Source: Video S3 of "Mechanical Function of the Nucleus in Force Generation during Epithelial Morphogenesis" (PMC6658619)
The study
The authors film single cells undergoing apoptosis in the folding leg epithelium of Drosophila, in leg discs dissected at the white pupal stage and cultured, and test which cell components matter for forces along the apico-basal axis.

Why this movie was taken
It is the klarsicht RNAi condition, to be compared with a control movie. Klarsicht is a Nesprin, part of the LINC complex that links the nucleus to the cytoskeleton. Green: GC3Ai, a cytoplasmic GFP reporter of caspase activity that marks the apoptotic cell. Red: α-catenin-TagRFP, an adherens junction marker. Both are expressed with apterous-Gal4. The nucleus is not labelled. Single panel, side (sagittal) view, with the red junction level, the apical side, at the top. The printed clock runs from 00:00 to 29:00 over 30 frames, read as min:s, so about 1 min per frame. The caption sets time zero at the end of the apoptotic cell's apical constriction. No scale bar is visible in the supplied frames.

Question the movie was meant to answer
When klarsicht is knocked down, how do the dying cell, its junctional signal and the apical surface of the epithelium behave over time?

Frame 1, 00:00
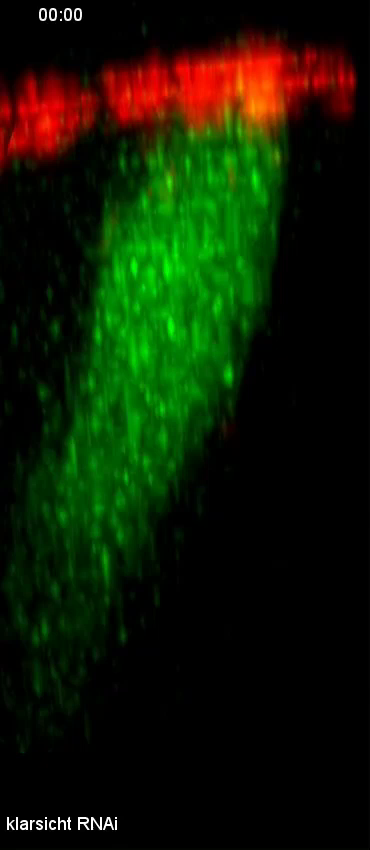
The dying cell belongs to a tall, one-cell-thick epithelium whose cells are held together apically by a belt of adherens junctions, marked here by α-catenin. Caspases are already active in it: they cleave GC3Ai, which lets the reporter fluoresce and fill the cytoplasm.

In earlier work on this tissue, apoptotic cells keep their apical adhesions, constrict, and then build an apico-basal myosin cable that pulls on their neighbours and helps fold the leg. Their nuclei first move from the apical to the basal half of the tissue, where an actin network tied to basal adhesions steadies them as the cable's lower anchor; Klarsicht, a nesprin that associates with microtubules, is needed for that move [PMC8508646]. Knockdown therefore asks whether a cell whose nucleus cannot take up its basal post can still pull the surface down. Neither nucleus nor myosin is labelled, so the evidence will be indirect: surface shape, junctional signal and cell shape.

At the start, which the caption equates with the end of apical constriction, the cell is still a long, slanted column, its reporter dimming toward the basal end. Its top overlaps the α-catenin layer, so it is probably still attached. That layer slopes gently, with no local dip above the cell, so no inward deformation is evident yet. The cytoplasmic speckle is probably imaging grain, and I would not read it as fragmentation.

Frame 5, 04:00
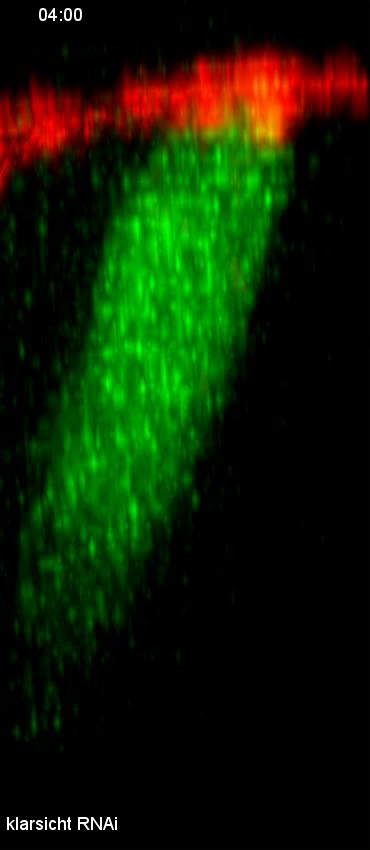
The dying cell is holding its shape and its apical attachment while its caspases remain active: four minutes after the end of apical constriction, it has neither rounded up nor broken apart nor left the layer, and its total GC3Ai signal has risen by about 15%, as continued cleavage would produce. The reporter still fills a slanted column of nearly the same length, and its top still overlaps the α-catenin layer, most strongly at one edge. Caspase activity has therefore not yet dismantled the junctions or the cell's columnar architecture.

The apical surface above the cell has not moved inward. The upper edge of the junction layer stays level or slightly raised there, while the layer beside it keeps its gentle slope. At the cell's top edge α-catenin reaches slightly deeper from minute to minute, but the whole layer drifts the same way, leaving a gain of less than a tenth of its depth. That could be the first sign of a pull or junctional material gathering at the constricted apex, and it is too small to tell which. Either no effective apico-basal force is reaching the surface, as a nucleus missing from its basal anchor site would predict, or it has not yet developed; only later behaviour and the control can separate these.

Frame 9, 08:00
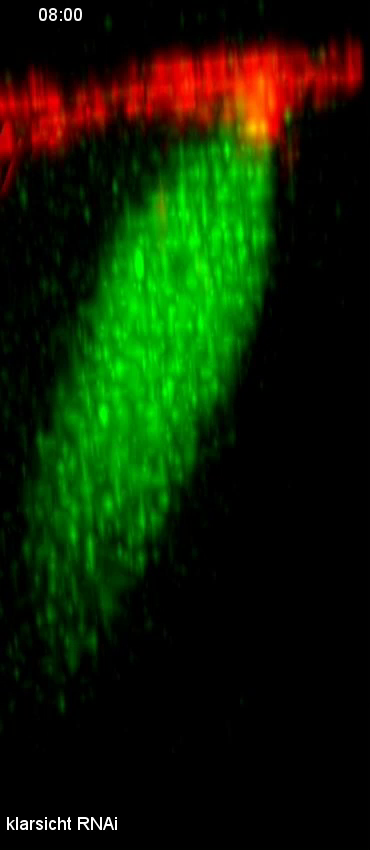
The dying cell is narrowing just beneath its junctions while staying attached to the epithelium. Over these four minutes its broad subapical shoulder slopes away progressively on one side, so the GC3Ai-filled cytoplasm now tapers toward a smaller contact at the opposite edge, where it still overlaps a concentrated patch of α-catenin. The deeper cell body keeps its slant and roughly its width, and the faint basal end varies too much to show real shortening. The reporter's centre moves basally by two to three per cent of the cell's length, so some cytoplasm is probably being displaced from the narrowing shoulder into the body. The cell is therefore remodelling locally rather than collapsing; cortical contraction or neighbours closing in around the apex could each do this, and without labelled myosin or neighbours I cannot choose between them.

The apical surface stays level above the attachment. The α-catenin patch now projects further beneath its neighbours' junctions, mostly because the underside of the layer beside it has risen; the patch itself deepens by only about a tenth relative to the surface above it. A weak tug on the junction is possible, but no pull is deforming the tissue, which fits, but does not prove, poor transmission of apico-basal force after klarsicht knockdown.

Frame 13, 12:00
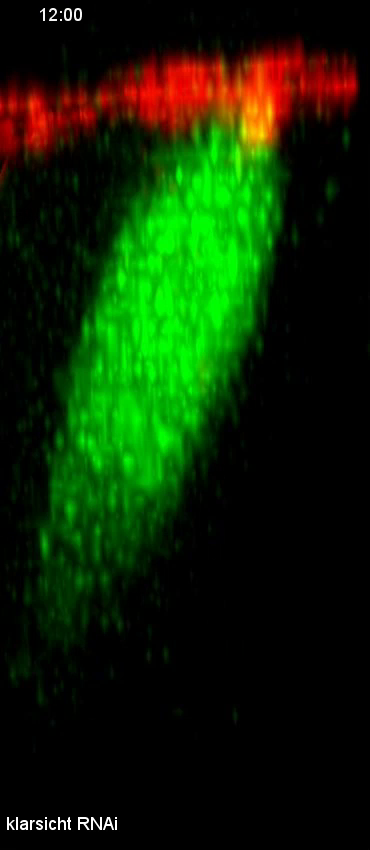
The dying cell is drawing its contents toward its apical side while remaining attached. Over these four minutes the GC3Ai signal strengthens in the upper and middle body, whereas the basal third thins and dims into a narrow tail, most clearly from about 10:00. At that point the reporter's centre, which had been shifting basally, moves apically by about 4% of the cell's length, undoing the earlier shift. The tip is too faint to tell retraction of the basal end from cytoplasm draining out of it. Cortical contraction from below or squeezing by neighbours could drive this; continued caspase cleavage may also brighten the reporter, but would not by itself empty the base. The subapical taper has not progressed, so the reversal comes from the basal end rather than from the neck reopening.

The apical surface still shows no inward dip; a low crest in the layer above the attachment merely levels off from about 09:00. The α-catenin patch at the attachment reaches deeper at 09:00 but recovers within a minute or two, so there is no sustained pull in this interval. The cell is thus changing shape without visibly indenting the surface, consistent with weak basal anchorage, though nuclear position remains unknown.

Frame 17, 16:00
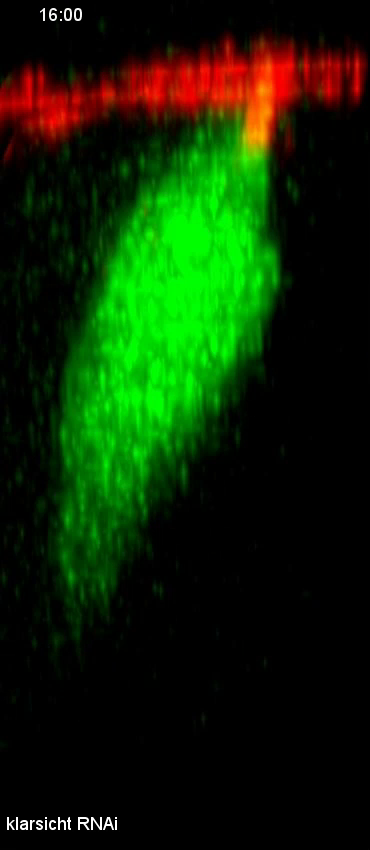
The dying cell is changing from a column into a spindle, hanging from the epithelium by a narrow subapical neck. The taper, which had paused, resumes: first the far shoulder recedes, then from about 15:00 the side beneath the attachment also turns concave. GC3Ai is now strongest in a bulging upper-middle body, with a slimmer basal tail. Cytoplasm is therefore probably collecting there rather than still moving toward the junctions, which refines my last reading. Contraction of the cell's own cortex or squeezing by neighbours could produce this shape. The tail's tip hardly shifts, so narrowing exceeds any shortening.

Attachment persists: α-catenin and reporter overlap in a narrow stalk. It stands out more partly because the underside of the junction layer beside it has risen, but its lower end also deepens minute by minute up to 15:00, then springs most of the way back at 16:00. A junction being tugged and partly released would behave like this, although junctional material gathering in a narrowing neck could also lengthen it. The apical surface above stays flat, so no force sufficient to indent the tissue is evident.

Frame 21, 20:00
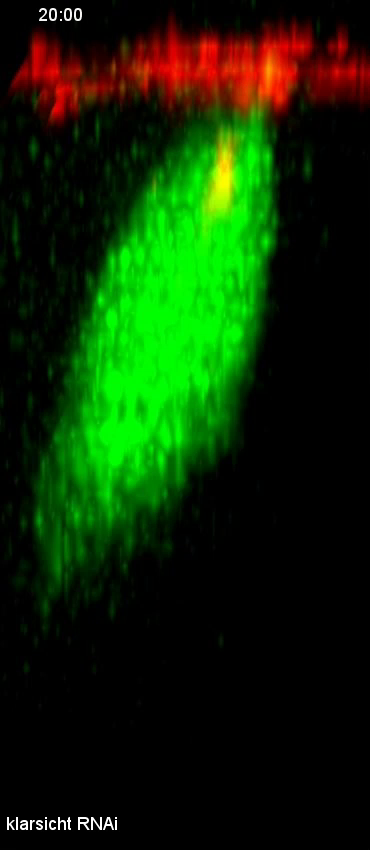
The dying cell's α-catenin patch is separating from the epithelium's junction layer and moving basally inside the cell outline. The patch is still continuous with the layer at 17:00, joined by a thinning connection at 18:00, and separate from 19:00. By 20:00 its lower end has moved basally by about an eighth of the cell's length, flanked by GC3Ai-filled cytoplasm. This steady descent, unlike the earlier fluctuations, marks a loss of junctional continuity. The cell top still meets the layer, so complete detachment is not established.

An apico-basal pull on the patch could explain this, as could junction disassembly with internalisation; the cell body's centre barely moves, so slipping of the whole cell explains little. The layer also shifts outward, mostly in one step as the connection thins at 18:00, accounting for roughly a fifth of the widening distance. Release of tension would do that, but so would movement of the whole tissue. The apical surface stays flat throughout. In this study's control movie the junctional patch also ends up inside the dying cell, but only after the surface has been drawn into a V-shaped dip. If there is a pull here, force generation is not abolished after klarsicht knockdown; its transmission to the surface may be what fails.

The narrow neck has filled with cytoplasm, and by 20:00 the strongest reporter extends more basally, so the spindle shape I described at 16:00 was transient.

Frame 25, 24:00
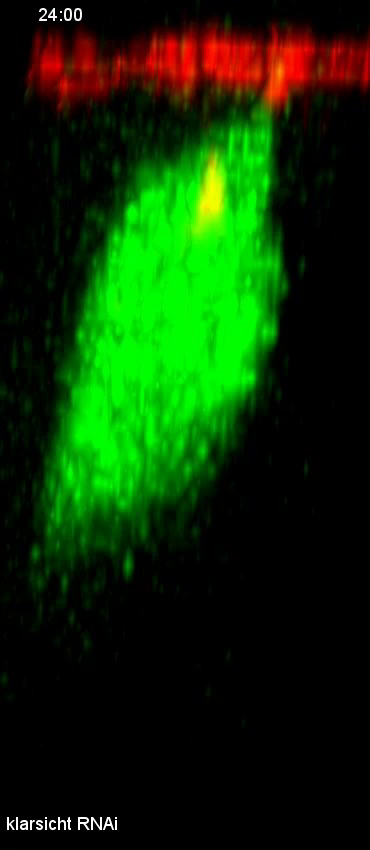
The dying cell is becoming stouter beneath the apical layer while its detached junctional patch first sinks further and then springs partly back. From 22:00 the side below its attachment bulges outward and the far shoulder fills out, so the body broadens by about 15% while shortening by only about 5%. By 24:00 only a narrow, dim strand of GC3Ai-filled cytoplasm reaches the layer, meeting a small α-catenin spur there, so a last contact probably persists. The space between body and layer does not clearly widen, so the cell is rounding up more than withdrawing. The faint basal tail retracts modestly, and the bright cytoplasm stays in one body with no visible fragmentation. Contraction of the cell's cortex or squeezing by neighbours could produce this.

The α-catenin patch keeps its size and sinks along the cell's slanted axis until about 23:00, although the body itself hardly moves, then rises by about a third of that distance. Junctional material is therefore moving through the cell, not just being carried with it. A contractile cable that draws the patch basally and then loses tension would fit; transport of internalised junctions could also move it.

The apical surface remains flat as this happens, again suggesting that little inward force reaches it.

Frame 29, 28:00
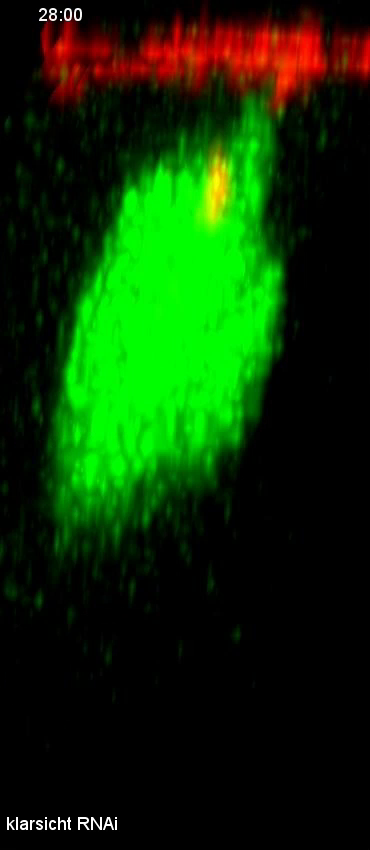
The dying cell has largely stopped shortening: it remains a compact, slanted body just below the apical layer. A thin, variable strand of GC3Ai-filled cytoplasm still reaches the α-catenin spur, so complete detachment is not shown. The reporter is still brightening, consistent with continued caspase activity or tighter packing of cytoplasm, but about a third of the cell is now at the display limit, so its even look says little about where cytoplasm lies. No fragments separate.

The detached α-catenin patch rises slightly by 26:00, then roughly holds its depth within the cell. It does not rejoin the layer, and its own signal does not strengthen, so nothing shows junctional material concentrating. The layer instead shifts outward at 27:00 by about a fifth of its thickness, which may be whole-tissue movement, and so patch and layer end slightly further apart. A cable still drawing the patch basally should keep moving it, so any earlier pull has probably ended or is being balanced.

The apical surface stays flat. Across the movie so far, junctional material left the layer without lasting indentation, fitting failed force transmission after klarsicht knockdown; whether the nucleus failed to reach its basal anchor cannot be seen.

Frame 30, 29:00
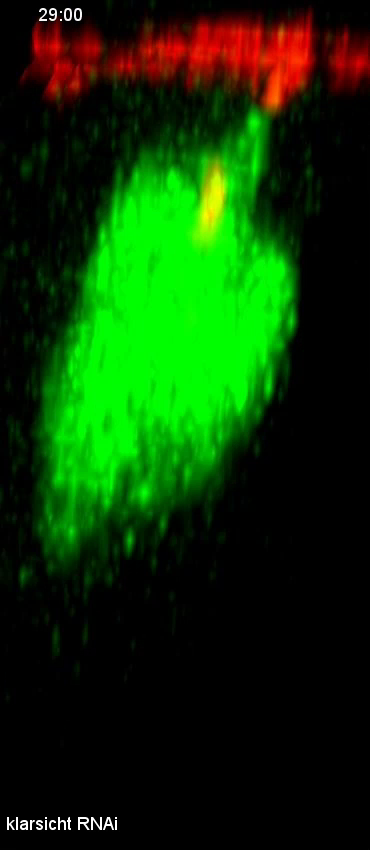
The dying cell ends the movie compact and unfragmented, still linked to the epithelium by a tether that has thinned in this last minute. The GC3Ai-filled strand is narrower and set off from the body by a sharper notch, while the shoulder below it bulges outward and the whole body broadens by nearly a tenth. It still meets the α-catenin spur, so the cell may be close to detaching but has not clearly done so. Cortical rounding or squeezing by neighbours could both drain the strand into the body.

The detached α-catenin patch drops in one step, its largest since 22:00, to its greatest distance yet below the junction layer. Most of that step is shared by the cell body, which also shifts basally, so the patch is mainly being carried as the tether stretches; one frame cannot show a renewed pull.

The apical surface remains without a dip. A dim gap in the layer beside the spur resembles one seen there at 18:00–19:00 that later closed, so I would not call it a junctional break. Junctional material thus moved inward without the surface following, consistent with poor force transmission, though one cell cannot establish that klarsicht loss is the cause.

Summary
A dying leg-disc cell can shape its epithelium only if its internal pull is held basally and passed through adherens junctions to the apical surface. In earlier work on this tissue, an apico-basal myosin cable supplies the pull and the nucleus, moved basally and steadied there, resists it; Klarsicht is needed for that move [PMC8508646].

Here the caspase-active cell starts as a long, slanted column attached to the α-catenin layer and changes little by 04:00, while its reporter brightens throughout, roughly doubling by the end. By 08:00 it tapers beneath its junctions, and from 10:00 its contents shift apically as its basal part thins. Near 16:00 it hangs from a narrow, α-catenin-rich stalk that has been deepening slowly and unevenly since the start. Between 17:00 and 20:00 part of that junctional material separates and sinks through the cell until about 23:00, then rises slightly, while the junction layer moves a little outward. From 22:00 the cell rounds up: across the movie it shortens by roughly 10–20% and widens by about a third. It ends at 29:00 as an unfragmented body on a thinning tether. The apical surface never forms a lasting dip.

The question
With klarsicht knocked down, the dying cell shortens and rounds up, and an α-catenin patch leaves the junction layer and moves basally, but the apical surface does not follow. The stalk at 16:00, the separation from 17:00 to 20:00 and the separate patch at 24:00 and 29:00 show this against a flat or gently sloping layer. In the study's control movie, the surface above the dying cell is drawn into a clear V-shaped dip at 15:10 while the patch is still attached, then flattens as the patch separates and stays inside the cell. Junctional separation is therefore not peculiar to the knockdown; the missing dip is the difference.

The movie answers the descriptive question clearly for one cell, but the mechanism only partly. Failed force transmission fits, and the study's text says the nucleus stays apical when klarsicht is inactivated, yet weak force or early junction disassembly would also leave the surface flat. Neither myosin nor nucleus is visible here, and each condition was compared in a single cell.

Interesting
1. The junctional material divides: one α-catenin patch descends while a spur stays in the layer, still touching the cell at 29:00. The patch moves about an eighth of the cell's length in four minutes while the cell body stays put, so something draws it through the cell. The junction may tear under load, or part may be internalised. The split is clear, its cause uncertain. Imaging E-cadherin and myosin, with laser cuts below the patch before 19:00, would help separate these; α-catenin labelled only in neighbours would show whose material it is.

2. The cell's last contact lies at one edge of its apex, not its centre. One neighbour may hold on longer, or pull may be uneven. I am fairly confident of the position in this view, but the slant could contribute. En face imaging with labelled neighbours would test it.

3. The cell shortens mainly from its basal end without fragmenting by 29:00, whereas the control cell is already lobed by about 24:00. Its basal hold may be weakening: in the study's talin knockdown movie, where basal adhesion is targeted, the surface also stays flat. Compaction is clear; the basal cause is a guess, because the tip is faint and one cell each cannot show a difference in fragmentation. Membrane, integrin and nuclear markers in several cells would test it.

